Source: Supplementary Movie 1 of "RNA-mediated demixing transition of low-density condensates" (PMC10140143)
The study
The authors use optical diffraction tomography, a label-free method that maps refractive index in three dimensions, to estimate the total mass concentration of membrane-less condensates in living cells. Refractive index rises in proportion to the concentration of biomolecules such as proteins and nucleic acids.

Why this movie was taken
It follows nuclear speckles in a live human U2OS cell expressing EGFP-SRSF2, with no drug treatment stated. SRSF2 is a marker protein for nuclear speckles; imaging it live avoids the problem that structures may move during fixation. Both panels show the same field: left, refractive index (grey) overlaid with EGFP-SRSF2 fluorescence (green); right, refractive index alone. Brighter grey means higher refractive index, with the display range set to 1.337-1.37. Images were taken on an HT-2H microscope. The printed clock runs from 0 to 3240 s over 19 frames, about 180 s apart if evenly spaced. Scale bar 5 µm.

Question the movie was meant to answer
How does the refractive index at nuclear speckles compare with that of the surrounding nucleoplasm, over time in a living cell?

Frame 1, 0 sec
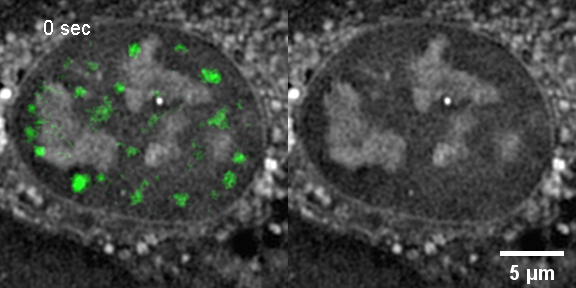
This U2OS cell is in interphase: a thin nuclear envelope encloses the nucleus and separates it from a granule-rich cytoplasm, whose brightest, highest-index granules are probably lipid droplets. Inside, two kinds of membrane-less body share the nucleoplasm with chromatin. The large, lobed, dense bodies are almost certainly nucleoli, although no nucleolar marker is present; ribosome assembly packs them with rRNA and protein, which raises their refractive index. EGFP-SRSF2 marks about twenty nuclear speckles, which store and supply splicing factors to nearby active genes. In other work, SRSF2 and its partners exchange between speckles and nucleoplasm within seconds to minutes, so a speckle can persist while its molecules turn over.

The experiment asks whether concentrating splicing factors also makes a speckle denser overall. At this point it apparently does not: the speckles lie mostly between the nucleoli and toward the nuclear edge, yet in the index map their sites blend into the nucleoplasm. Even the most SRSF2-rich speckle, below the large lobed nucleolus, has no dense counterpart. Enriched SRSF2 may therefore be offset by less of something else, such as chromatin. Many speckles are ragged rather than round, consistent with ongoing transcription, since blocking transcription typically rounds and enlarges them. One small, very dense intranuclear dot lacks SRSF2, and its identity is unclear.

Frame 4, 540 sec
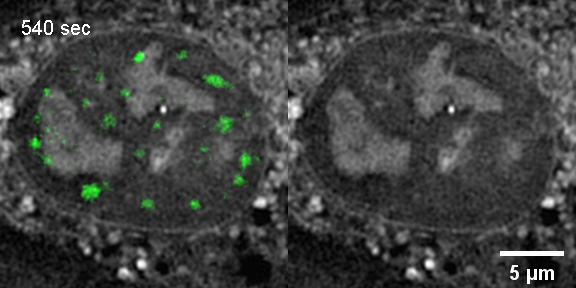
The nucleus keeps its internal layout over these nine minutes while individual speckles change outline, as expected of bodies held in place by surrounding chromatin even as their contents exchange. Nearly every large speckle can be followed. The pair near the nuclear edge beside the smallest nucleolus stays two separate bodies, and the SRSF2-rich speckle below the large lobed nucleolus goes from compact to more ragged. The broad, faint speckle between the two largest nucleoli shrinks to less than half its starting area. Because most speckles dim together at 540 sec, a small focal shift explains this at least as well as loss of SRSF2.

The nucleus also appears to rock by 2–3°: speckles on opposite sides turn counterclockwise together until 360 sec, then swing about half or more of the way back, on top of a general drift that may belong to the stage. Cytoskeletal pulling on the envelope is a likely cause. Outside, the cytoplasmic granules rearrange between time points, probably through motor-driven transport.

The larger speckles still have no matching dense patch in the index map, whereas the nucleoli stay distinct, so the time-zero result was not a momentary coincidence.

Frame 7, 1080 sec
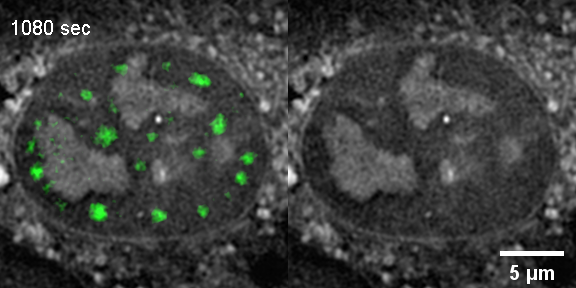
The nucleus is rotating as a unit, and faster: speckles and large nucleoli turn together by roughly 9° counterclockwise in this view, with more than half of that coming in the last three minutes. Because opposite sides move in opposite senses once the shared drift is removed, stage motion alone cannot explain it. Dynein and actin pulling through envelope linkers turn interphase nuclei in other cells, and probably do so here.

The speckle between the two largest nucleoli regains by 720 sec the area it had at time zero, with no neighbour seen fusing into it, and then becomes more compact and richer in SRSF2, with about one and a half times its starting signal by 1080 sec. It could be recruiting protein, but several central speckles brighten at the same 720 sec step as the elongated central dense body loses its upper part, so a tilt or focal shift is at least as likely for the recovery. The SRSF2-rich speckle below the lobed nucleolus is compact again, so its raggedness was reversible.

Even the brightened speckle has no dense patch in the index map: a larger SRSF2 content brings no visible rise in total concentration.

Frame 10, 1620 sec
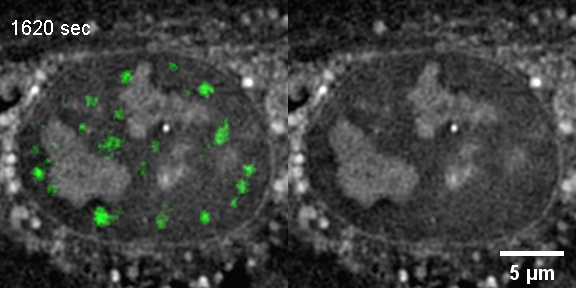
The nucleus stops its counterclockwise turn and swings back about 2°, nearly all of it between 1260 and 1440 sec. Speckles near the smallest nucleolus drop while those at the opposite edge hardly shift, beyond a shared drift. Cytoskeletal pulling on the envelope is therefore probably an unsteady, changing balance of forces rather than a constant torque.

The speckle between the smallest nucleolus and the central dense body loosens, then leaves only scattered SRSF2 specks by 1620 sec. Several interior speckles, including the one between the two largest nucleoli, and one near the lower envelope become patchy at that time. Dispersal is possible, but the central dense body has regained its upper part and the smallest nucleolus has dimmed, so a changed focal plane fits better. This also strengthens the focal reading of the earlier dip and recovery between 540 and 720 sec. The edge pair draws closer, almost touching, without clearly fusing.

Whether compact or frayed, the speckles still blend into the nucleoplasm in the index map, and patches losing SRSF2 signal leave no visible density change behind.

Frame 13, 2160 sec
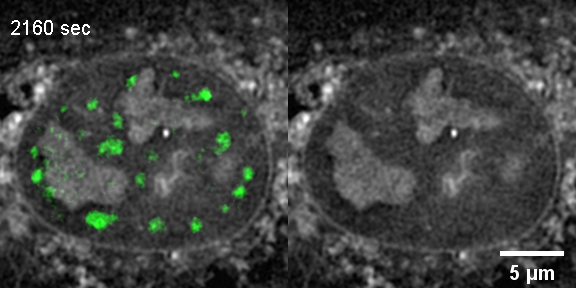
The SRSF2-rich speckle below the large lobed nucleolus changes shape for longer than before. It puts out an arm by 1800 sec, becomes elongated, and through 2160 sec keeps an area roughly 30% larger with more SRSF2 signal. It may have joined the small satellite at its flank or recruited protein, since other speckles were still patchy when the arm appeared.

The speckle between the two largest nucleoli, patchy and dim through 1800 sec, regains a compact, SRSF2-rich body in the same position. Reassembly is possible, but the smallest nucleolus also sharpens and the central dense body now resolves into a thin, branched ribbon, so refocusing probably contributes. That ribbon could be a thread-like nucleolus or an envelope infolding. By contrast, the speckle beside the smallest nucleolus that broke up earlier remains scattered specks, leaving true dispersal open there. The edge pair is again two distinct bodies about 1.5 µm apart, so its near contact has not yet led to fusion.

The nucleus turns a little further back clockwise, by about 2°, with most of that between 1980 and 2160 sec. The speckles and large nucleoli keep their relative places, so the forces on the envelope probably turn the nuclear contents together.

Even where SRSF2 signal returns or a speckle grows, no dense patch appears in the index map.

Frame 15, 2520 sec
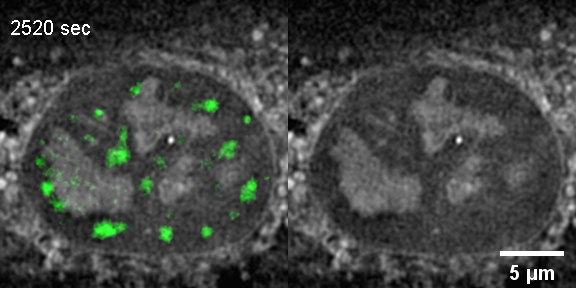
The paired speckles at the nuclear edge beside the smallest nucleolus appear to fuse. Two separate bodies about 1.5 µm apart at 2160 sec form one elongated body, about 2.6 µm long, by 2340 sec and a shorter, broader one by 2520 sec. The joined body holds about as much SRSF2 signal as the pair did together, as fusion would predict. In other cells nuclear speckles have been seen to fuse during confined migration (PMC11574006), and modelling of nucleoli suggests that chromatin slows coalescence (PMC8613291). Fusion probably happens here, though two bodies overlapping in a shifted focal plane could look the same.

The speckle between the two largest nucleoli compacts, then joins its smaller upper neighbour through a narrow neck. This is contact rather than completed fusion, and the focal caveat is stronger: the central ribbon has broadened back into a lobed body and the envelope has blurred.

The nucleus has stopped swinging clockwise and turns back counterclockwise by no more than about 1°, barely above what can be resolved here.

Neither the merged body nor the neck shows a dense patch in the index map, so joining speckles brings no visible rise in total concentration.

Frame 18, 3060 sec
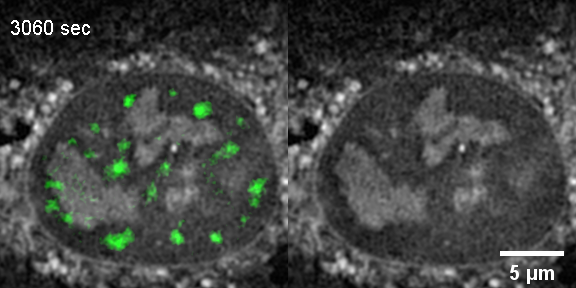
The speckle between the two largest nucleoli fails to complete fusion with its upper neighbour. Their neck thins by 2700 sec, and by 2880 sec a compact, SRSF2-rich body and a small remnant lie apart, remaining distinct at 3060 sec with only faint SRSF2 signal between them. Contact therefore need not lead to coalescence; intervening chromatin may limit it.

The merged body beside the smallest nucleolus frays at 2700 sec, compacts into one rounded body at 2880 sec, then shows a lower lobe at 3060 sec. The compact stage, with as much SRSF2 signal as before the fraying, favours a real merger without proving it. Focus or tilt probably explains part of the fraying: the speckles nearby and along the lower envelope fray together at 2700 sec, and later the smallest nucleolus dims while the ribbon-like central body changes shape. On the opposite side, the bright speckle between the lobed nucleolus and the envelope gives way to several similar, fainter patches at 3060 sec, which may share that cause.

The nucleus turns counterclockwise by about 4–6°, fastest between 2700 and 2880 sec, beyond a shared drift. After several minutes of near standstill, such a burst is consistent with shifting cytoskeletal forces.

Neither the compacted speckle nor the broken neck has a matching change in the index map.

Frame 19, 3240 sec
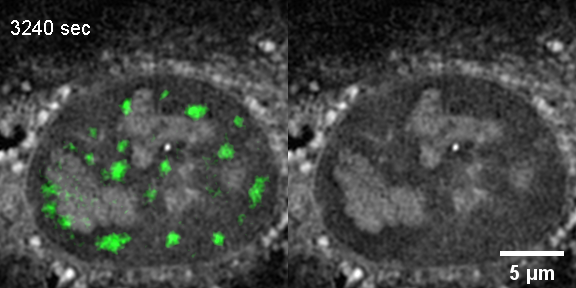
The speckle between the two largest nucleoli stays apart from its upper neighbour, which has become more compact, so their brief contact has now been followed by at least six minutes of separation. Both bodies keep their places, consistent with chromatin holding them apart. Beside the smallest nucleolus, the lower lobe is drawn back into a single elongated speckle with undiminished SRSF2 signal. This favours a lasting merger of the former pair, but the smallest nucleolus sharpens at the same time, so a shift in focus could contribute to the shape change.

The nucleus turns only 1–2° further counterclockwise beyond a shared drift; the fast phase has ended, as expected if the envelope forces fluctuate.

Through frayed, compact and joined states, speckles in this 54-minute record never stand out as the nucleoli do. Averaged over the well-isolated speckles, their refractive index differs from that of the adjacent nucleoplasm by no more than about a twentieth of the nucleolar contrast. The speckles therefore probably concentrate SRSF2 and its partners while holding a total mass concentration close to the nucleoplasm's, although differences in single speckles are lost in the noise.

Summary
In this interphase nucleus, membrane-less bodies share the nucleoplasm with chromatin. Dense bodies, almost certainly nucleoli, keep a high refractive index throughout, while EGFP-SRSF2 marks about twenty speckles, which store and supply splicing factors. Most large speckles keep their relative places for 54 minutes while changing outline, consistent with confinement by chromatin and molecular exchange known from other work.

The speckle between the two largest nucleoli shrinks by 540 sec, recovers by 720 sec and brightens, becomes patchy around 1620–1800 sec, recovers by 2160 sec, and joins its upper neighbour at 2520 sec. The two are separate again by 2880 sec. The SRSF2-rich speckle below the lobed nucleolus elongates after 1620 sec and stays roughly 30% larger in area. A pair beside the smallest nucleolus becomes one body after 2160 sec, with about the same total SRSF2 signal, and is a single elongated body at 3240 sec. Focal or tilt changes could explain part of this, because nearby bodies often change together.

The nucleus turns about 10° counterclockwise by 1080 sec, swings back about 3–4° by 2160 sec, then turns counterclockwise again by about 7°, mostly after 2700 sec. Fluctuating cytoskeletal forces on its envelope probably drive this.

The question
Speckles have a refractive index very close to that of the surrounding nucleoplasm, so concentrating SRSF2 does not make them denser overall to any extent seen here. Reading the grey scale as linear over the stated display range, well-isolated speckles differ from the adjacent nucleoplasm by less than 0.0002 on average, and SRSF2-rich areas are if anything about 0.0002 lower than SRSF2-poor nucleoplasm as a whole. Nucleoli exceed the nucleoplasm by about 0.006, which shows that the map can detect denser bodies. Compact, frayed and joined speckles look alike in this respect.

The movie rules out a nucleolus-like contrast in this cell, and an average rise of even a tenth of it, but answers the quantitative question only partly. It shows one cell and one plane through it, the same speckles recur from frame to frame, and noise, limited depth resolution and focal shifts could hide differences in individual speckles; original index values from many speckles and cells are needed.

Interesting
1. The nucleus rocks rather than turning steadily, with two bursts of 3–6° within three minutes separated by slow or reversed motion. Its contents move together, so rotation is fairly certain, but the motor is a guess: dynein or actin acting through envelope linkers. Tracking in three dimensions while inhibiting dynein or actin, or disrupting the linkers, would test this.

2. Speckle contact has different outcomes: one joined pair separates, while another probably stays merged. Chromatin or differing surface properties could limit coalescence; modelling of nucleoli suggests that chromatin slows it (PMC8613291). Confidence is moderate for the separation, and low to moderate for the merger, which conserves SRSF2 signal but coincides with focal changes. Rapid three-dimensional imaging with labelled chromatin, before and after altering chromatin compaction, would distinguish fusion from overlap.

3. A small, very high-index dot lacking SRSF2 persists beside a large nucleolus and moves with the nucleus. Its persistence is certain; its identity is not. It reaches the top of the display range in nearly every frame, far above the nucleoli. It could be a nuclear lipid droplet, abundant in oleate-treated U2OS cells (PMC7266991) though no oleate is mentioned here, or a compact protein body. Lipid dye and markers for PML and Cajal bodies would discriminate. If it is lipid, the usual conversion from index to protein or nucleic acid concentration would not apply.

